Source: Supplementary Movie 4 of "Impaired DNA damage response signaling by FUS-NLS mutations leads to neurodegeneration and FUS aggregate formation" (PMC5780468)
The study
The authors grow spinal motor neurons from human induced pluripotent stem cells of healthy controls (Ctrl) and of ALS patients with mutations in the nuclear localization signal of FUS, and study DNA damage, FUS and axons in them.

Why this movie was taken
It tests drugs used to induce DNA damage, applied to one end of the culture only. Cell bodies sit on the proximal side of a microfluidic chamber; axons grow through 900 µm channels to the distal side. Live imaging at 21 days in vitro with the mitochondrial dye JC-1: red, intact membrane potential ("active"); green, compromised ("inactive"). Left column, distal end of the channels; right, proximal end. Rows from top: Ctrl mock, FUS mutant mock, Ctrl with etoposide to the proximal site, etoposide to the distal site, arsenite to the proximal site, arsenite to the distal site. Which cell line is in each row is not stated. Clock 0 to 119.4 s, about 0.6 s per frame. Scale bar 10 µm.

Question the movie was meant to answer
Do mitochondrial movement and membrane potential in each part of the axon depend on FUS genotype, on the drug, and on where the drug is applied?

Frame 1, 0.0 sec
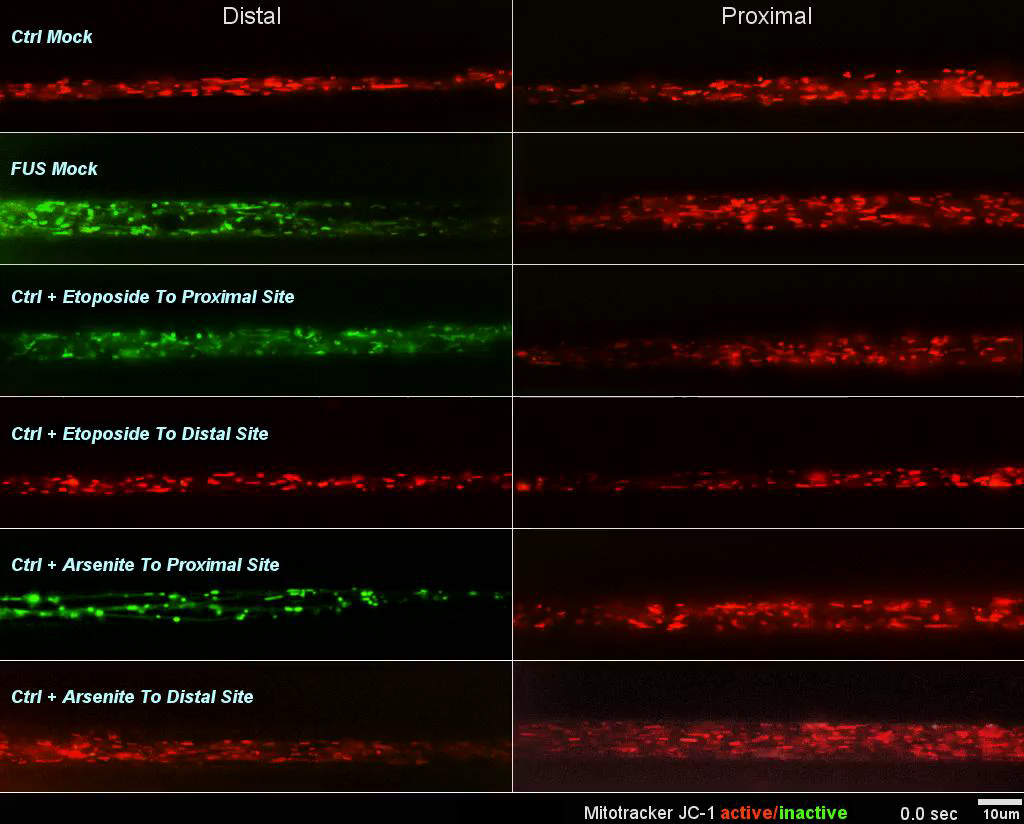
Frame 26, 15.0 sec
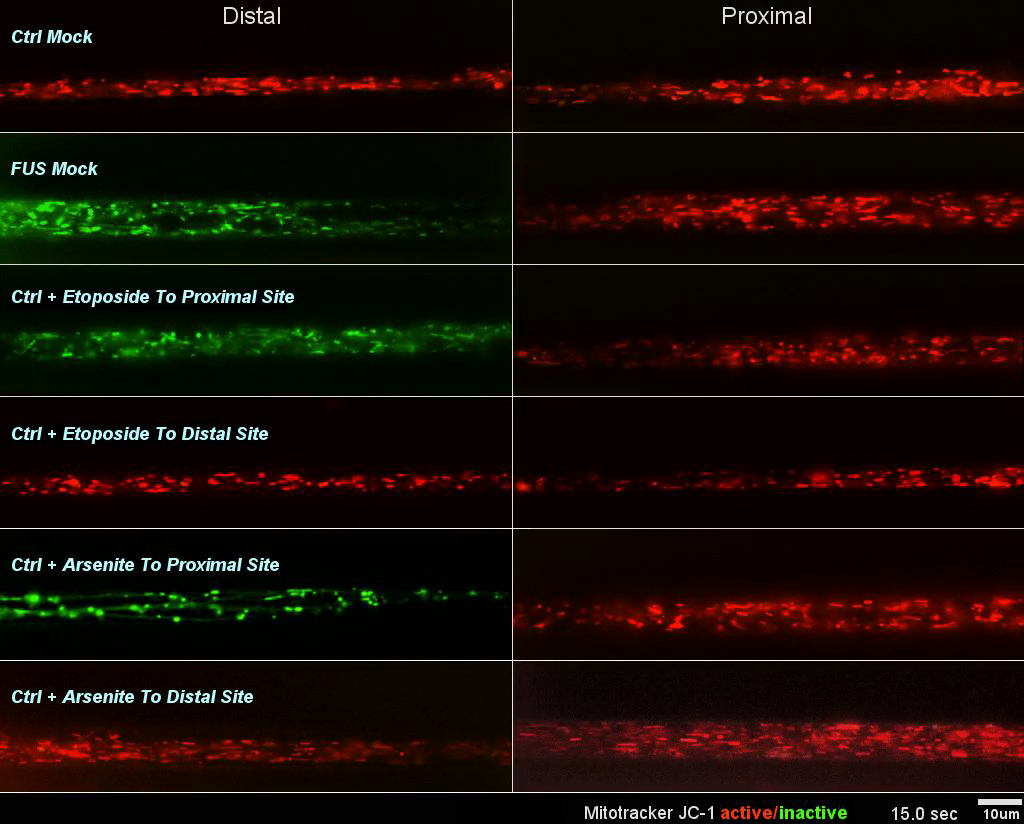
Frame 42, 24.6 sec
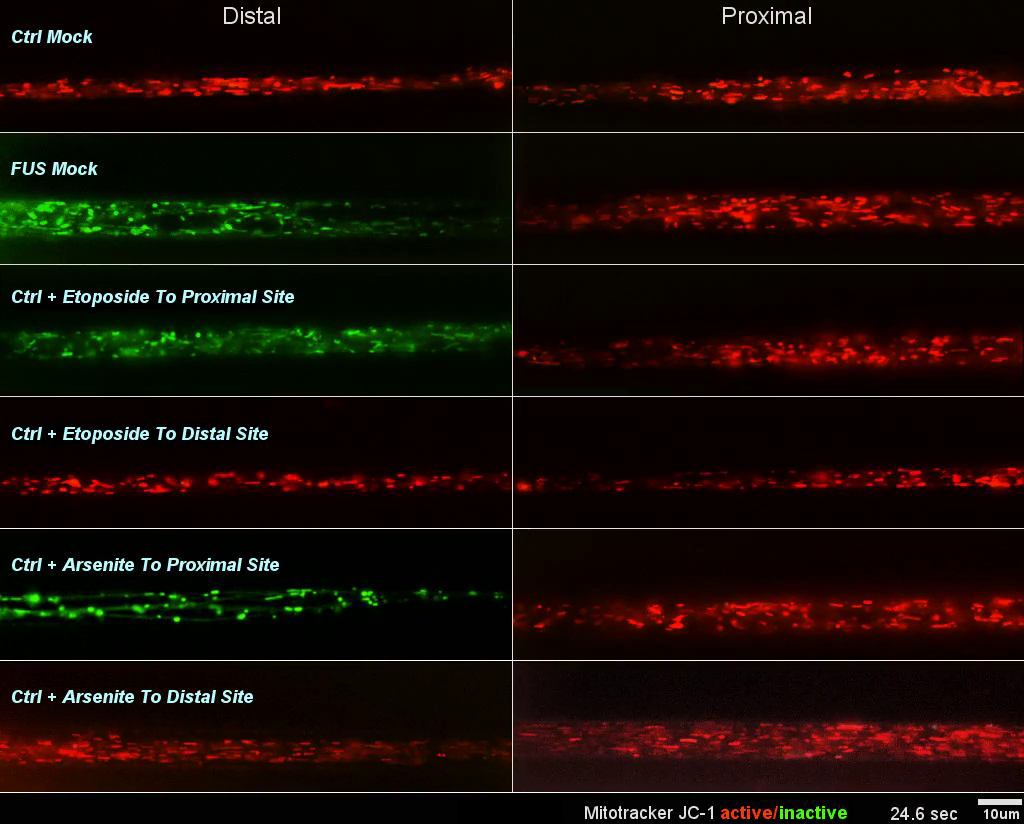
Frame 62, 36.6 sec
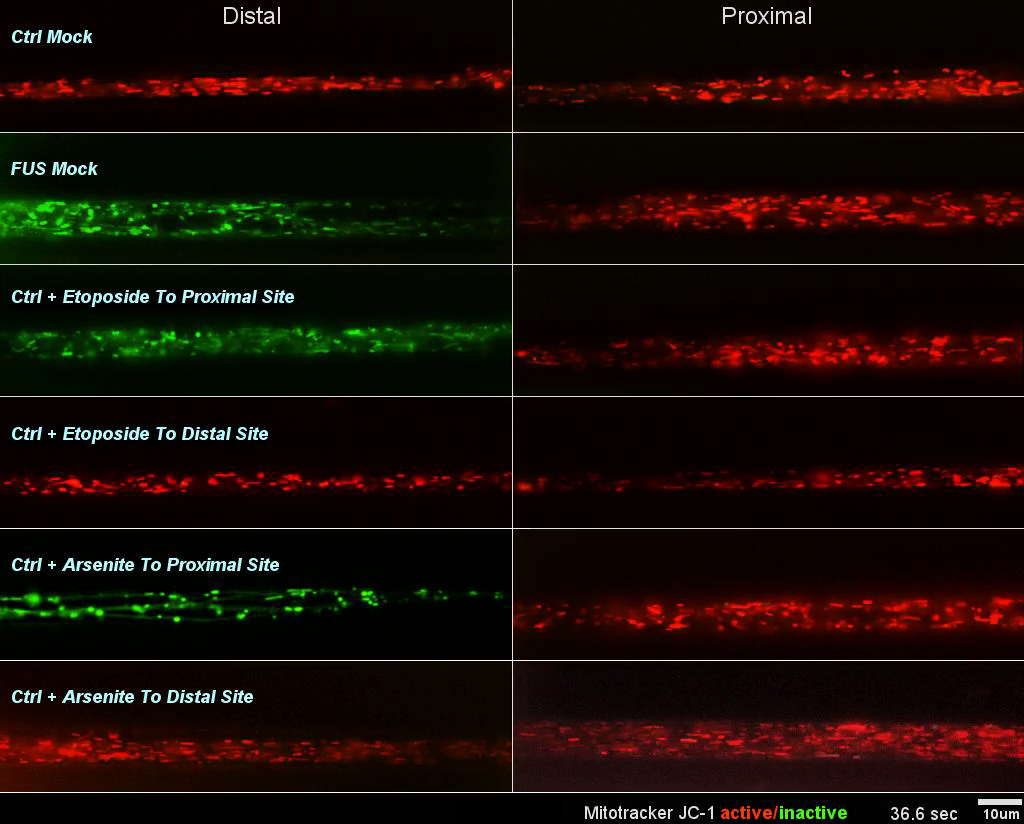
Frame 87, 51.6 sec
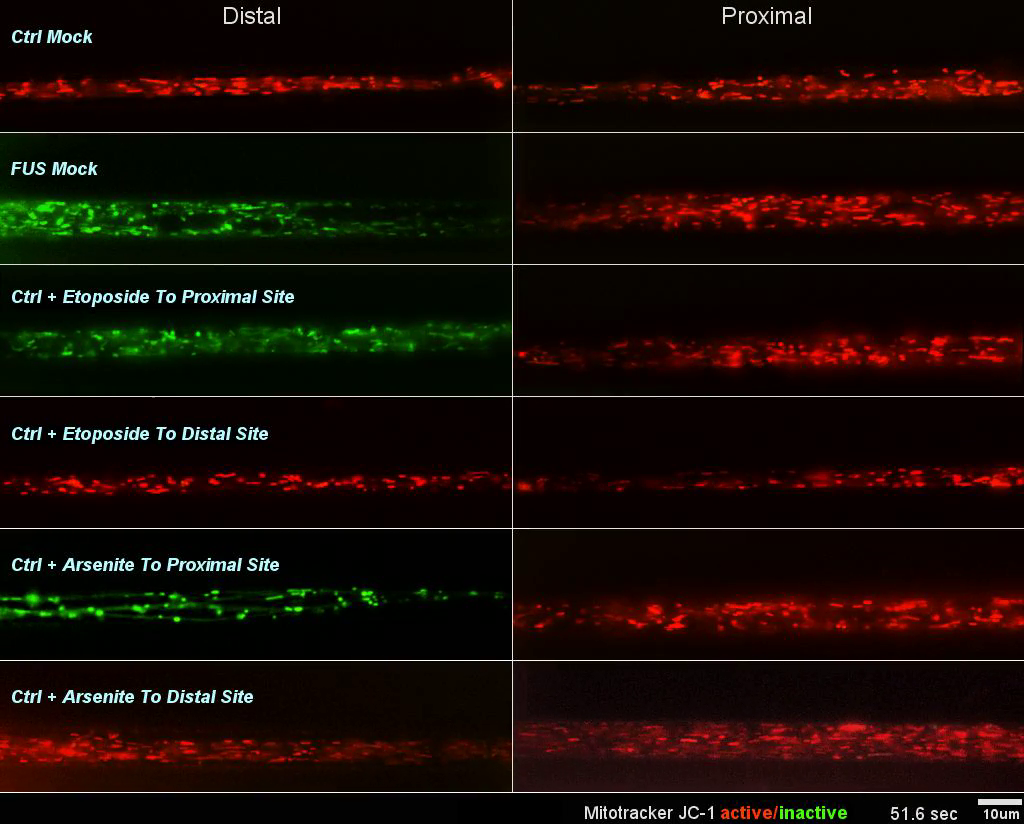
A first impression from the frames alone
Outward supply continues near the soma while the distal axon is arrested, with no visible pile-up. Seen in frames: polarized mitochondria keep running outward near the soma (notes: up to about 21 µm in FUS mutants, 14 µm after proximal etoposide), while distal mitochondria stay put. Neither segment visibly gains or loses mitochondria over two minutes. Inference: unless return traffic balances it, outward flux must end in the unimaged middle of the channel, by docking, turning back or degradation. That would predict an accumulation zone or a turnaround point. Alternatively the panels show different axons, or two minutes is too short to see a build-up.

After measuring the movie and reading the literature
Mitochondria near the soma move both ways
Where the far end of the axon is still, mitochondria near the cell body run outward but some also run back, mostly fainter ones, so these short movies do not require a hidden pile-up and cannot rule one out.

The first reader saw mitochondria running outward near the soma of FUS-mutant axons, and of control axons given etoposide or arsenite at the soma, while distal mitochondria stood still. It inferred that outward supply must end unseen in mid-channel unless return traffic balances it.

What would decide this is missing: no movie images the mid-channel, nothing shows that distal and proximal panels are the same channel, and two minutes is short. The inference is therefore neither proved nor excluded.

The contrast is real. Distal traffic is nearly absent in 7 of 7 affected panels in three movies (at most 3 gate crossings each; control 16/19 outward/return). Synthetic movers were recovered in two of these panels. Near the soma, runs reach about 86 µm in FUS and 49 µm after etoposide.

The reader overlooked return traffic. It is present in 6 of 6 affected JC-1 proximal panels, though scarce in FUS (25/3 in Movie 4, 11/1 in Movie 3). In Movie 4 FUS axons, 17 outward runs had brightness 0.29 and 8 return runs 0.12; some are visible in row kymographs. Return runs were fainter in 10 of 12 proximal panels measured. Two control panels of Movie 3 were the exceptions.

An outward excess appears in 11 of 14 JC-1 proximal panels, including controls with moving distal ends, so it is not a signature of arrest. It is strongest in FUS mock, however, which favours the reader. Against that, the one FUS MitoTracker recording gives 24/28 crossings and 11 outward versus 22 return runs. This too is fragile: it shifts to 17/12 at a high threshold, and FUS-corrected MitoTracker leans outward (27/20). My preferred reading, at about 60%, is ordinary two-way traffic with fainter returns. Whether they are faint through low potential or small size is untested; they are faint in FUS MitoTracker as well.

Gain or loss could not be judged from brightness. Red signal rose 18% in FUS and 44% with etoposide but fell 19% in control, and stationary spots changed too (few spots in FUS).

The source paper reports distal arrest with normal proximal motility, without direction in what I read; Fig. 6g and Supplementary Figs. 3-6 and 8-9 were not opened. The follow-up measures the direction ratio and finds FUS proximal traffic close to controls. In mouse axons, mitochondria from the tip do not reach the soma, so near-soma traffic that turns over before the tip can be normal. Only the direction counts in these movies are new.

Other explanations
1. Real net outward supply that ends by docking, turnover or reversal in mid-channel (about 18%). For: FUS JC-1 25/3 and 11/1; FUS proximal signal +18%. Against: FUS MitoTracker 24/28, outward excess in 11 of 14 JC-1 panels including those with active distal ends, brightening of stationary spots (small n).
2. Sampling of a few movers over 2 min (about 18%). For: 17 versus 8 runs; direction differs among panels (etoposide-distal 7/8, PARP1-distal 11/16, FUS-corrected JC-1 1/1). Against: 11 of 14 panels lean the same way.
3. Proximal and distal panels from different axons: not excluded; Methods fix the window positions but do not say that the same channel is paired. Compatible with all readings and blocks any mass balance.
4. Drift, repeated frames or compression (about 4%): no repeated frames; tracks span tens of µm at different speeds.

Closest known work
Nearest: PMC6233479 (opened), the follow-up by the same group: same chambers and windows; defines an antero-/retrograde track ratio at both readouts and finds FUS proximal trafficking clusters with controls while distal is arrested. Differs: no mid-channel imaging or mass balance; I did not see its ratio values.
PMC4865487 (opened): in mouse hippocampal axons, mitochondria returning from axon ends never reach the soma and few outbound ones reach the end. It cites work for and against a link between direction and membrane potential; those papers were not opened.
Abstracts only: PMC5636840 (transport defects in FUS-ALS motor neurons); PMC7896009 (retrograde transport in zebrafish); PMC9561864 (reduced outward with sustained return traffic in tauopathy neurons).
Left as new: only per-panel direction counts with return-run brightness for these drug and FUS movies.

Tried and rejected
Total fluorescence as accumulation: rejected, since stationary spots change as well and Ctrl mock and arsenite-distal fall about 20-25%. Maximum-projected kymographs alone: they hide dim returns, corrected by row kymographs. First detector run gave no counts and was redone; Movie 8 was not reached in a check and was run in a check, without FUS+AdOx. The injection test stopped before the brightest FUS-proximal level. Movie 8 mock rows as replicates: rejected as reused. Claim that dim returns are peculiar to JC-1: dropped, because FUS MitoTracker returns are dim too.

